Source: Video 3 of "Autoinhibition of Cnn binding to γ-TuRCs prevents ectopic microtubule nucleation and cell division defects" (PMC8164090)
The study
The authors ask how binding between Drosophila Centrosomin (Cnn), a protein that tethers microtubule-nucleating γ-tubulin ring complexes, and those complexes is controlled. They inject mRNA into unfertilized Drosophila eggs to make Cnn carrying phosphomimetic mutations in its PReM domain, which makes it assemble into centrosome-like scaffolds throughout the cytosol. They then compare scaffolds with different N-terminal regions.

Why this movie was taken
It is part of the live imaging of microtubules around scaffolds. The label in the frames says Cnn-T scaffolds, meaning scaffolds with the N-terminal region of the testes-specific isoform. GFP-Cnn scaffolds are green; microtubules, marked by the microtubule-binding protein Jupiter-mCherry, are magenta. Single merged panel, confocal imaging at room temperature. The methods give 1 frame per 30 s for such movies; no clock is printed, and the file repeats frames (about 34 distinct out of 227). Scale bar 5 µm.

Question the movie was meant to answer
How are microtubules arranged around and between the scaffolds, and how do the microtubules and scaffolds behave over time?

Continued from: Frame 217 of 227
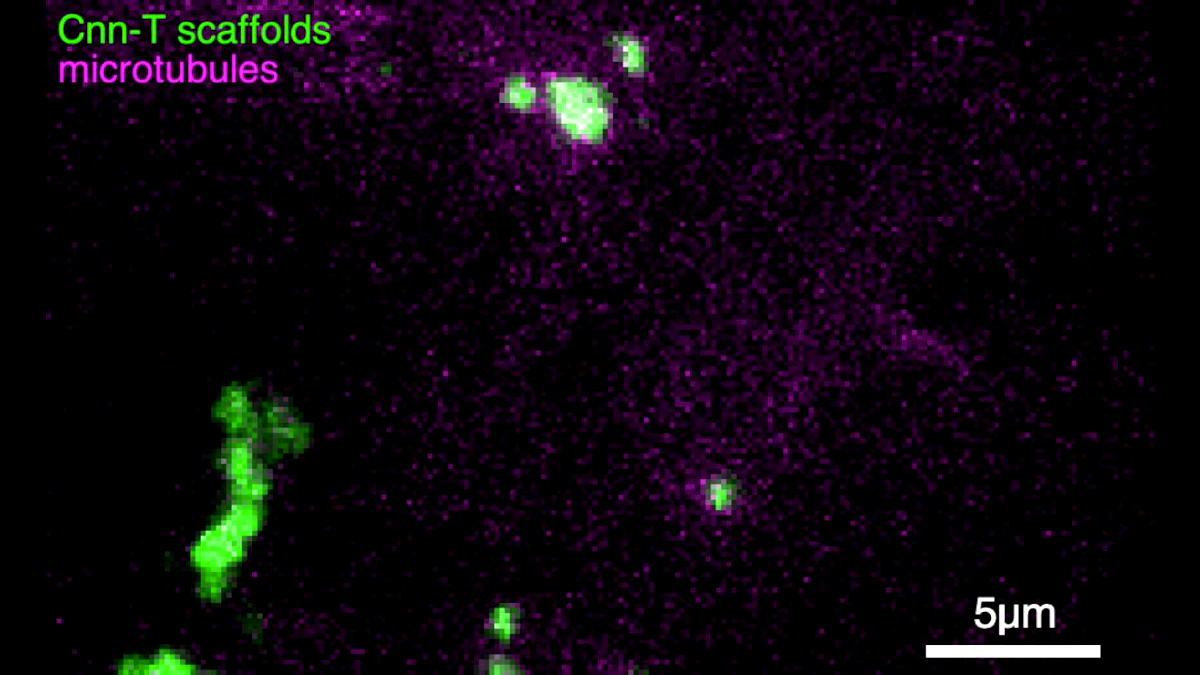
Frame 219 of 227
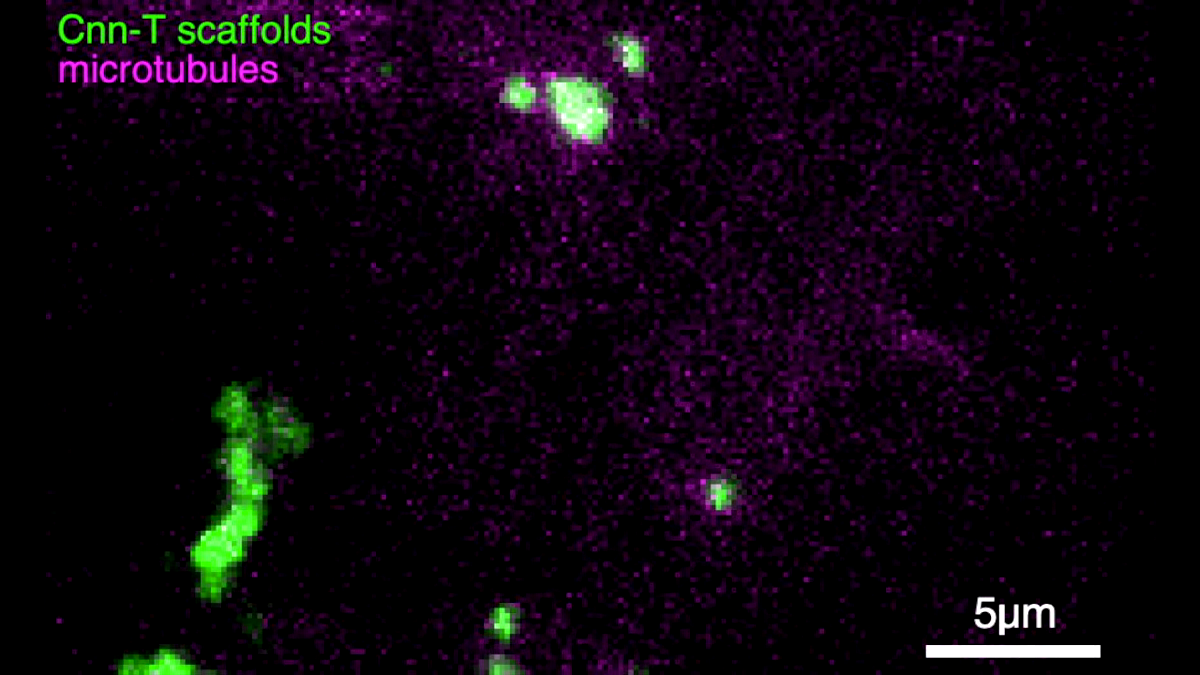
The system does not visibly change here: the Cnn-T scaffolds keep the same positions and outlines, and Jupiter shows the same weak signal around the cluster, the isolated scaffold and the last faint streak. Even the fine speckle in the microtubule signal matches, so this is almost certainly the same exposure repeated, with no biological time passing. The stillness therefore does not mean that flow has stopped, that the scaffolds have become anchored or that the remaining microtubules are stable.

The halo at the cluster is uneven, with a faint Jupiter spur less than 1 µm long below the body. That shape fits a few short microtubules held at the scaffold surface somewhat better than Jupiter or tubulin soaked evenly into the Cnn network, but the signal is close to noise, and a repeated exposure cannot confirm it.

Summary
PReM-phosphomimetic Cnn assembles into scaffolds without centrioles, as reported before (PMC3988887). The testes-specific N-terminal region pulls down γ-tubulin from embryo extracts (PMC6065531), so it should let scaffolds tether γ-tubulin ring complexes and organize microtubules. The file holds 19 distinct exposures, so at 30 s each it spans about 9 min. For the first 2.5 min (frames 1–61), scaffolds drift and deform unevenly, with only sparse Jupiter streaks. From about 3 to 5 min (frames 73–121), microtubules build into dense bundles, some ending on or passing through small Cnn-T scaffolds, others with no visible scaffold; Jupiter outside scaffolds rises at least fourfold. Several scaffolds converge by about 5.5–6 min (frames 133–145), forming an aster-like focus, probably through motor pulling, although flow could contribute. Overall Jupiter is already falling then. From about 6.5 min (frame 157) the bundles clearly fade, both at scaffolds and away from them, and clustered scaffolds partly separate. By 9 min (frame 217) long microtubules are nearly gone. The scaffolds persist, and the cluster keeps more Jupiter on and around it than its members had at the start, either short microtubules or retained protein. Cnn-T scaffolds therefore outlast the long arrays, whose abundance probably depends on cytoplasmic state as well.

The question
The movie answers partly. Microtubules form bundles that end on, embed or nearly link small Cnn-T scaffolds (frames 109–145, clearest at 121), and several tracts point toward one cluster (133–145). Others make a tapered spindle-like bundle with no visible scaffold at it (145–169). Arrays grow and fade within about 5 min, while scaffolds drift, bend, converge, adhere and sometimes separate (frames 121–217). This fits γ-tubulin ring complexes tethered by Cnn-T, but nucleation, capture and polarity cannot be told apart without visible plus ends or γ-tubulin. One optical section also misses scaffolds out of focus, and this movie alone cannot compare N-terminal regions.

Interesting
1. Microtubules rise and fall nearly together, at scaffolds and away from them. Jupiter around the cluster peaks at frame 121 and in the spindle-like bundle at 133, and both lose at least half by 169 while the cluster's Cnn signal holds steady, so focus is unlikely to be the only cause. A companion movie of scaffolds shows a similar transient lasting about 4 min. A global change in polymerization, perhaps tied to cyclin–Cdk1 activity, could cause this: stabilized Cyclin B3 makes microtubules polymerize throughout Drosophila eggs (PMC11152073). The link is a guess. Volume imaging with a Cdk1 sensor, and repeats with kinase inhibition, would test it.

2. Two hinged bundles close into one tapered, spindle-like bundle without a visible scaffold (frames 121–145). Crosslinkers and minus-end motors such as Ncd, which stabilizes acentrosomal oocyte spindles (PMC5626551), may focus microtubules on their own. However, one end tapers toward the scaffold cluster with faint Jupiter between them (133–145), and in a companion movie a similar bundle forms between scaffolds, so scaffolds may still guide it. The shape change is clear, the mechanism a guess. EB1 tracking would give polarity, and inhibiting dynein or Ncd would test motors.

3. The largest scaffold never gains an evident array, while smaller ones do (frames 121, 169). Size alone is unlikely to explain it: a companion movie shows far larger Cnn-T scaffolds with dense arrays. The cytoplasm beside this one holds almost no Jupiter throughout, so local shortage of microtubules or tubulin is plausible, as are buried N-terminal sites. The absence is consistent but comes from one scaffold in one section. γ-Tubulin imaging and local cold-regrowth assays across many scaffold sizes would test it.

